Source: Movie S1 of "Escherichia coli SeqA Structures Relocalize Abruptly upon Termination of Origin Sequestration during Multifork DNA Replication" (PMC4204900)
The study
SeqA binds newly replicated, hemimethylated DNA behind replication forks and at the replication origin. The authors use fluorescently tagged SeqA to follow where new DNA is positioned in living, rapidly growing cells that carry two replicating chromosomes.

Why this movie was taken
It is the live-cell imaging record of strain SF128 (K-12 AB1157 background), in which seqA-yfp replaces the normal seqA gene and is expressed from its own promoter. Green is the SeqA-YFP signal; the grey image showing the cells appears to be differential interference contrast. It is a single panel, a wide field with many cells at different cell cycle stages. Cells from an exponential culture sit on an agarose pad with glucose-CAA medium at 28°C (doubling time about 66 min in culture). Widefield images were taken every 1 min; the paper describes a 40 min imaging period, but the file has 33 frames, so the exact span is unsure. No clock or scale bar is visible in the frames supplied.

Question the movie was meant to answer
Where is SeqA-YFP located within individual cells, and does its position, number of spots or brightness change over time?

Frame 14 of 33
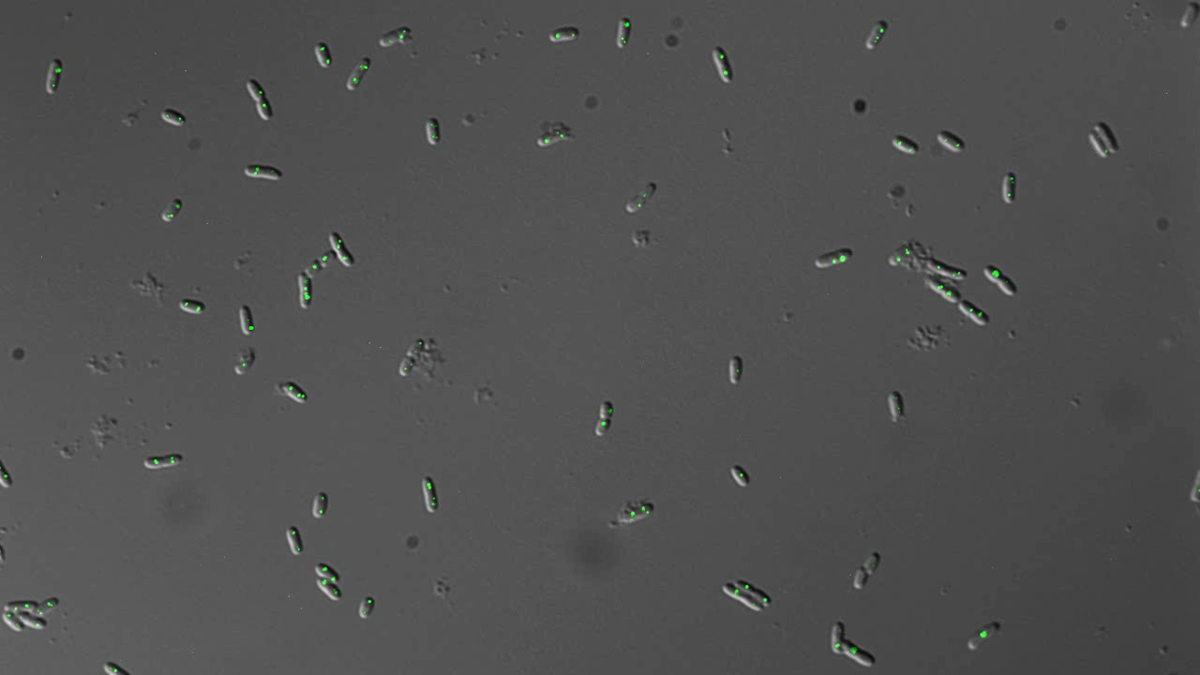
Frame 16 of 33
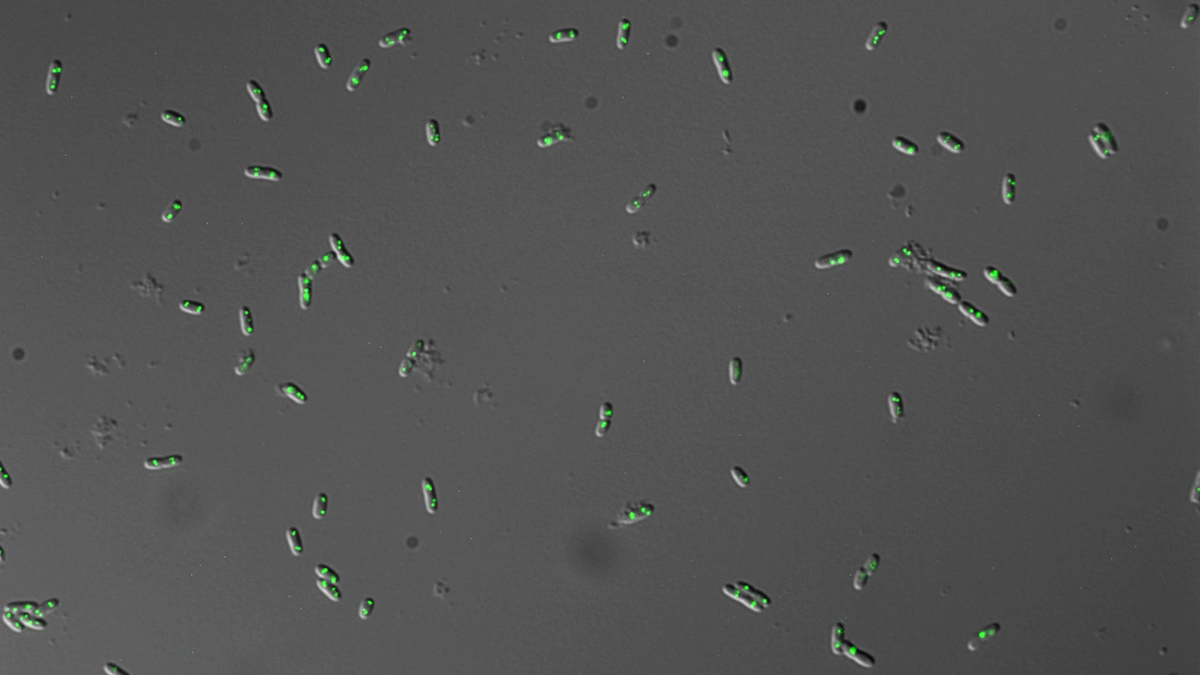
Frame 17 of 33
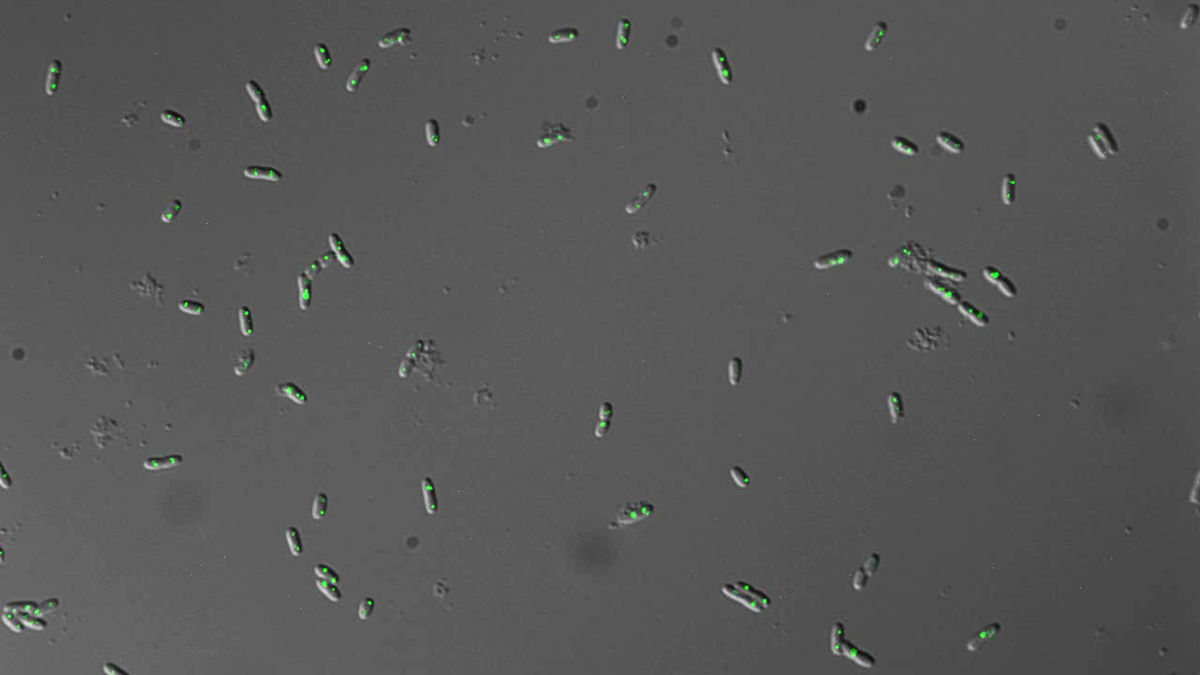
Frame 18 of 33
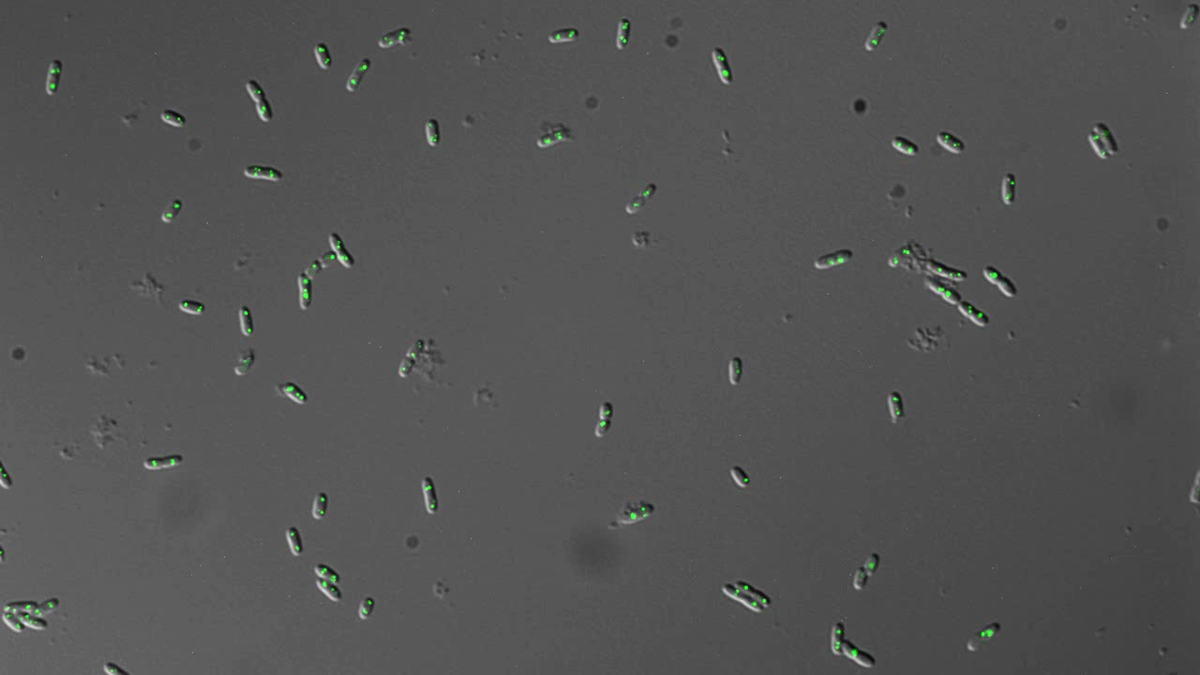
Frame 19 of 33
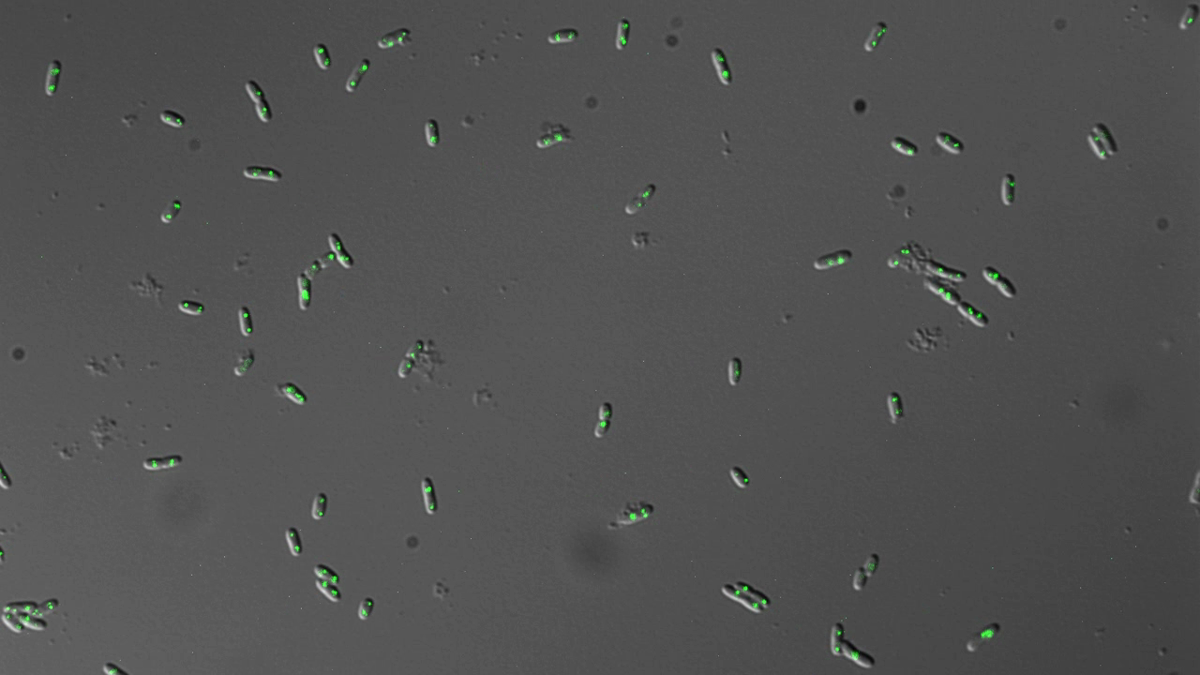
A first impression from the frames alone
One mid-cell SeqA focus is replaced within a few frames by one focus in each half, and the change lasts. Seen: a single focus stays near mid-cell to frame 13. At frame 14 a compact focus lies toward one end, and by frame 16 each half has one. The two-focus layout then holds to frame 33. The change takes about 1-3 frames after at least 10 stable ones, so it looks like a switch rather than gradual drift. The notes favour the end of one round followed by a new start. Inference: another reading fits multifork growth at least as well. SeqA is known to sequester new origins for a sizeable part of the cycle. New DNA from sister origins could be held together at mid-cell during sequestration, then move rapidly to the quarter positions when sequestration ends, with forks already running. No origin, fork or terminus label separates these readings.

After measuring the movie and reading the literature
SeqA spot jumps from cell middle to quarters
In a young E. coli cell the bright SeqA spot marking newly copied DNA stays at the middle for over ten frames and is then replaced within two frames by one spot in each half, which is the main published result of the source paper, illustrated there with what is evidently the same cell.

Not testable here: the cause of the jump. The movie carries one label, no z-stack and no perturbation, and the paper has no other movie.

SeqA marks newly copied, hemimethylated DNA. The first reader saw one mid-cell spot in a short rod give way to one spot per half. The pixels show this. The spot stays at 0.49-0.53 of cell length in frames 2-13, is at 0.73 in frame 14, and is joined by a weaker spot at 0.26 in frame 15, one frame before the reader put it; two spots last to frame 33. The one-frame stagger holds at five thresholds. Among 32 isolated rods, two keep a single mid-cell spot in frames 4-11, and both switch (2 of 2); the second does so after a dim interval and less cleanly. Of 19 two-spot rods, 18 never show a single mid-cell spot in frames 21-32 and one does. Between frames 13 and 14, 24 of 32 rods are unchanged and eight change, the target included; none of the other seven goes from mid-cell to a quarter. Drift is under one pixel against an eight-pixel jump. Brightness is not comparable across frames.

The source paper is about this event. Its title and abstract state it, Fig 1C-D shows and plots evidently the same cell, Fig 4 builds the model on the same three images, Fig S2A repeats them, and Table S2 averages 40 cells at 11 and 14 min. Text S1 confirms that movie and figure share an experiment.

The reader's preferred reading, release of sequestered DNA with forks already running, is the authors' own. It rests on matched averages: 16 min of oriC hemimethylation, initiation near 2 min, and SeqA-oriC colocalization of 95% in the smallest class. Several measurements go against a simple version. Colocalization is 75% again in the few four-focus cells. First-jump times range from 5 to 17 min among experiments. In frame 14 mid-cell has fallen from 179 to 16, so in this cell no bright second structure is seen waiting at mid-cell. The authors also argue that sister pairs move together, one chromosome after the other, which differs from the reader's sister origins parting. They leave open whether relocalization ends sequestration or follows it.

Seen: an abrupt, lasting change of SeqA position in two rods of this movie. Untested: that it coincides with origin release in the same cell, and how the DNA or protein moves. Nothing new remains; the nearest paper opened is the source itself.

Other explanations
1. End of one round, new start elsewhere (the first reader's 'notes' reading), about 10%. For: rounds overlap a little, old forks terminate at about 6 min in the origin-tagged strain. Against: flow cytometry puts initiation near 2 min, so new forks exist already; SeqA does not colocalize with Ter, though that strain initiates at 39 min, so its cycle differs. Not tested in this cell. 
2. Two foci separated before frame 14 but hidden in z or unresolved. Two unresolved foci at mid-cell are part of the main account. Two foci already at the quarters before the jump, about 3%: the focus stays at 0.49-0.53 for 12 frames. No z-stack tests it. 
3. Focus, drift or display artefact, about 2%: position change of about 8 px, lasting 20 frames, not shared by any other rod at frames 13-14, though 7 other rods show threshold flicker. The stagger holds at thresholds 10-40, but an upper focus clipped to black by the overlay in frame 14 cannot be recovered. 
4. Loss of sister cohesion or tension release ('snap') without a sequestration link, about 10%. For: abrupt separation of sister loci is known. Against: the authors argue that sister pairs co-segregate, which rests on fork number and model, not on sister labels. 
5. SeqA disassembly and reassembly rather than DNA movement: a mechanism within the main account, untested; the faint remnant and the dim interval in the second rod are compatible.

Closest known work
Nearest is the source, PMC4204900 (opened): same event, evidently same cell, same explanation; nothing is left as new in the observation. PMC7803763 (opened at passages): SeqA at mid-cell in newborn cells while replisome foci are more often at the quarters, cells with one replicating chromosome; differs in growth rate and question. PMC3749930 (opened at passages): SeqA prolongs cohesion of oriC and snap loci, gln separates abruptly in slow growth; differs in following single loci and sister separation. Helgesen 2015 NAR seen only as a reference, not opened.

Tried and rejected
My first draft said neighbouring cells were unaffected at the jump: the count is 24 of 32 unchanged, 8 changed including the target, so it was narrowed. It also said the stagger was insecure: it survives thresholds 10-40. Fluorescence conservation was tried: total green in the cell goes from about 2000-3700 to about 3600-7100, but per-frame scaling makes it unreadable as protein amount. Automatic focus counts over 46 regions were noisy from merged cells and debris, so 32 isolated rods were used instead. Six cells viewed by eye: four others with few early foci (y,x = 33,564; 130,432; 140,950; 257,833) do not show a clean mid-cell to quarter switch.

